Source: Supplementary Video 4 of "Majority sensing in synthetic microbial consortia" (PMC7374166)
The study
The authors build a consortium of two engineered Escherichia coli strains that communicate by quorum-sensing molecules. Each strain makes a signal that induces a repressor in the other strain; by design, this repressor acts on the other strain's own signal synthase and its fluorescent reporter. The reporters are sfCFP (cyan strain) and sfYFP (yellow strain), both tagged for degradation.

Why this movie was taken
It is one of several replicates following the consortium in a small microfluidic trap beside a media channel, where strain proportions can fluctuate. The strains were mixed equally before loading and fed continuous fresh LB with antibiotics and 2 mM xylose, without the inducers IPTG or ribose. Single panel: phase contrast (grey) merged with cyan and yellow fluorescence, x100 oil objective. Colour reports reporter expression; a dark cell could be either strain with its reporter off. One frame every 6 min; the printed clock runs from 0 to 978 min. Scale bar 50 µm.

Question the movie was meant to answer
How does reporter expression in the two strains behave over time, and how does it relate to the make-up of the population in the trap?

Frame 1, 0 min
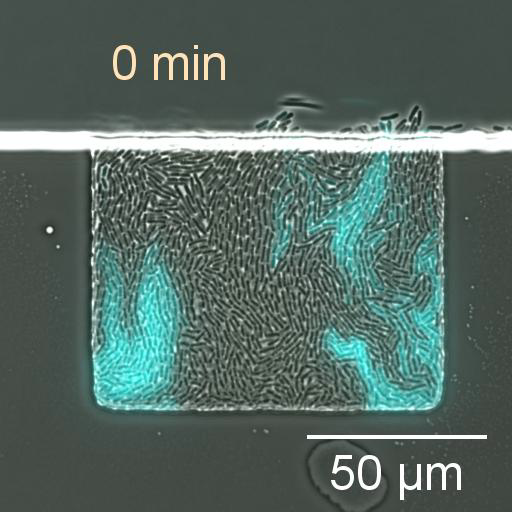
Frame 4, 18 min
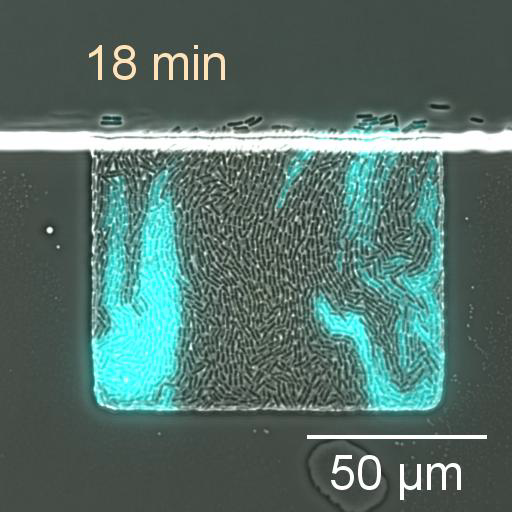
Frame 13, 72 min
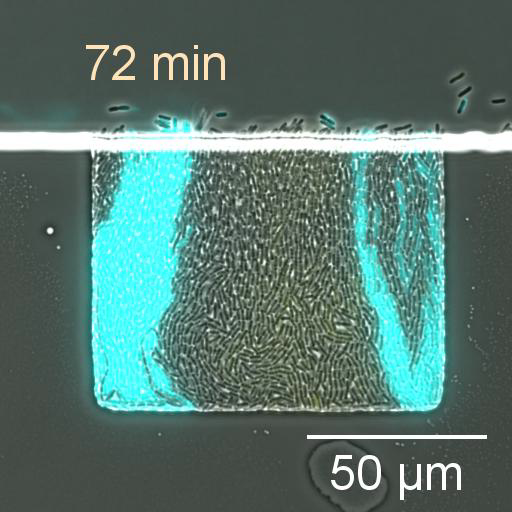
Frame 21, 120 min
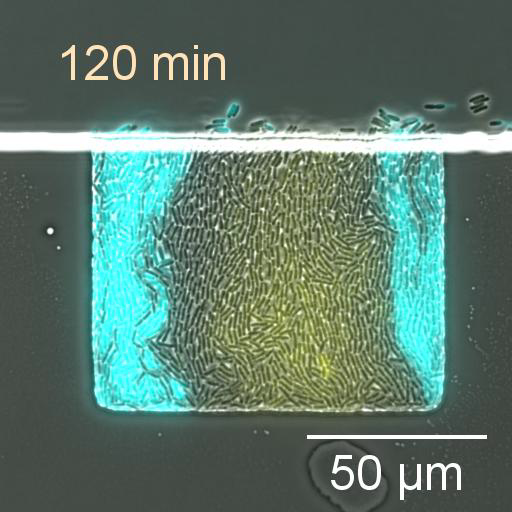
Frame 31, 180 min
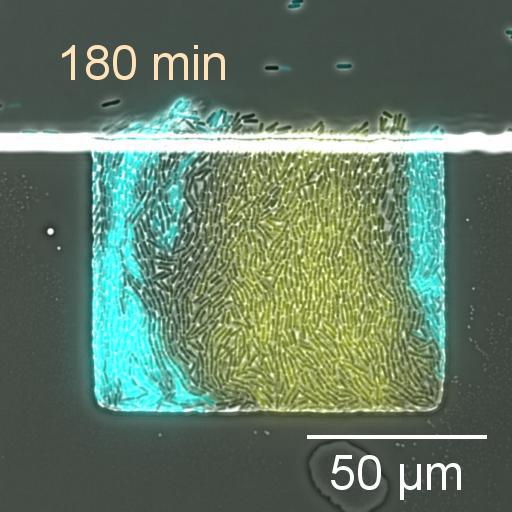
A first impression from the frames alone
Both reporters are on and YFP rises while the CFP-on share is near its largest. Frames: CFP domains brighten and broaden to fill a large part of the trap by 54-78 min, and YFP emerges in the centre from about 48 min and keeps rising to 162 min with no matching loss of bright CFP. Knowledge: a mutual-repression toggle predicts that strong CFP signalling should hold YFP down. Inference: the block may be relaxing from a pre-imaging state (signal accumulated during loading, then washed out by flow), or the trap may settle into spatial coexistence instead of one switched state.

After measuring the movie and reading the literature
Yellow switches on while cyan still brightens
In this two-strain mutual-repression community the yellow strain starts to glow while the cyan strain is still brightening and near its widest; the paper already plots this overlap, and whether it is a start-up effect or a response to strain numbers cannot be settled because dark cells carry no strain label.

Two things cannot be tested here: which strain a dark cell belongs to, and how much signal each strain sees. Causes below are inference.

The overlap itself is real. In this trap the cyan-glowing area grows from 19% to 37% by 42 min; yellow in the centre is flat until 36 min, then climbs from 42-48 min. Cyan cells were not dimming unseen: a third of the cyan pixels are clipped, but the unclipped glow outside the left wall rises until about 66 min. Constant background argues against a display change. Yellow rises beside bright cyan in the other 3 of 3 majority movies opened.

Two parts of the first account need correcting. Cyan is lost by 162 min: its area is down 42%. And glowing cyan was never dominant: 37-49% of the trap at its peak, depending on the cut, although the authors estimate 68%.

So the premise that cyan should hold yellow down is too simple. The paper's mixtures show both strains partly on near 60% yellow, and its equations at weak signal give one state with both on, though not at strong signal.

The paper says yellow turns on because cyan cells decline. The order of events is mixed. Yellow onset precedes the cyan-area peak in 2 of 4 majority movies (Video 3, 24 vs 84 min; Video 5, 72 vs 102 min), coincides within a frame in this one, and follows cyan decline in Video 1. With a stricter onset only 1 of 4 keeps the early order. Cyan area also grows when cells merely brighten, and the authors' own cyan share for Video 3 falls from the start. Video 2 switches late, after the shares cross. On the other side, 6 of 6 traps opened begin cyan-on and yellow-off, and in Video 5 yellow is half-way up with cyan on 69% of the trap. Cells were concentrated together and loaded before flow. A start-up relaxation added to partial repression is my best reading at about 45%; share alone is 35%.

Stable coexistence is not supported: cyan is gone by 720 min. Yellow is weaker near cyan in 4 of 4 majority movies, which could be short signalling range or dark cyan cells.

The source paper describes yellow-on before cyan-off and plots this movie's curves (Supplementary Fig. 9). The start-up reading is not in what I read, and is unproven. Score: low to modest. Decisive test: constitutive strain labels and traps started from opposite pre-set states.

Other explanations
1. Share only, the paper's reading: fewer cyan cells, less signal, YFP on (35%). For: Video 1 onset at 42 min with CFP area down 0.74 to 0.60; main-movie onset and CFP-area peak within one frame; authors' cyan fraction falling from the start in Video 3 and Video 2's late switch; Video 3 returns to cyan as yellow cells are lost. Against: CFP-area order in Videos 3 and 5 (+2 test only); in Video 5 YFP reaches half its final level at 264 min with CFP on 69% of the trap, where wells predict little yellow.

2. Local composition / short signalling range (10% as sole cause, plausible as contributor). For: YFP is lower near CFP domains in 4 of 4 majority movies. Against: dark cyan-strain cells may line the domains; the gradient remains in Video 1 at 198 min near the patch that is losing CFP, so identity is confounded.

3. Stable spatial coexistence (5%). Against: CFP area falls to 0.05 at about 300 min and is zero from 720 min.

4. Bistability with memory (under 5%). The authors' equations are bistable only near r 0.6-0.7 at N 0.6-1.0, where a cyan-on start holds Y at 0.03-0.11; the observed rise does not fit being held there.

5. Display artefact: unlikely, given rising unclipped glow and constant background.

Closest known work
PMC7374166 (opened; source, nearest): same movies and curves, overlap plotted and described. What is left as new is only the unproven suggestion that part of the early flip is start-up.
PMC7290156 (opened, passages): synthetic toggle in one E. coli strain; initial state and hysteresis control spatial pattern. Same: history dependence of mutual repression under diffusible signal. Differs: repression inside one cell, not between strains.
PMC7228966 (opened, passages): two E. coli strains in chambers 25-250 um apart; distance shapes AHL response. Differs: no mutual-repression toggle in the passages searched.
PMC4851387 (not opened; abstract only): quorum-sensing-coupled toggle theory.
Alnahhas 2019 (trap strain-ratio fluctuations, cited by the source): searched for, not found in PMC, not read.

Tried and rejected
Clipped CFP hiding a fall: rejected by unclipped glow. Halo creating the YFP gradient: rejected, flat at 0 min. Memory/bistability: narrow window in the authors' equations in which YFP would stay low (constant density and growth are my assumptions). Fixed onset clock: rejected. 'Onset before share falls in most movies': withdrawn; it holds in 2 of 4, and in 1 of 4 at a 5% onset. Measurement limits: the C>25 area in Video 3 at 72 min was 0.86 in a check but 0.47 in a check, an unresolved discrepancy between runs, so I used C>60; Video 5 onset moves between about 36 and 108 min with the statistic and cut.

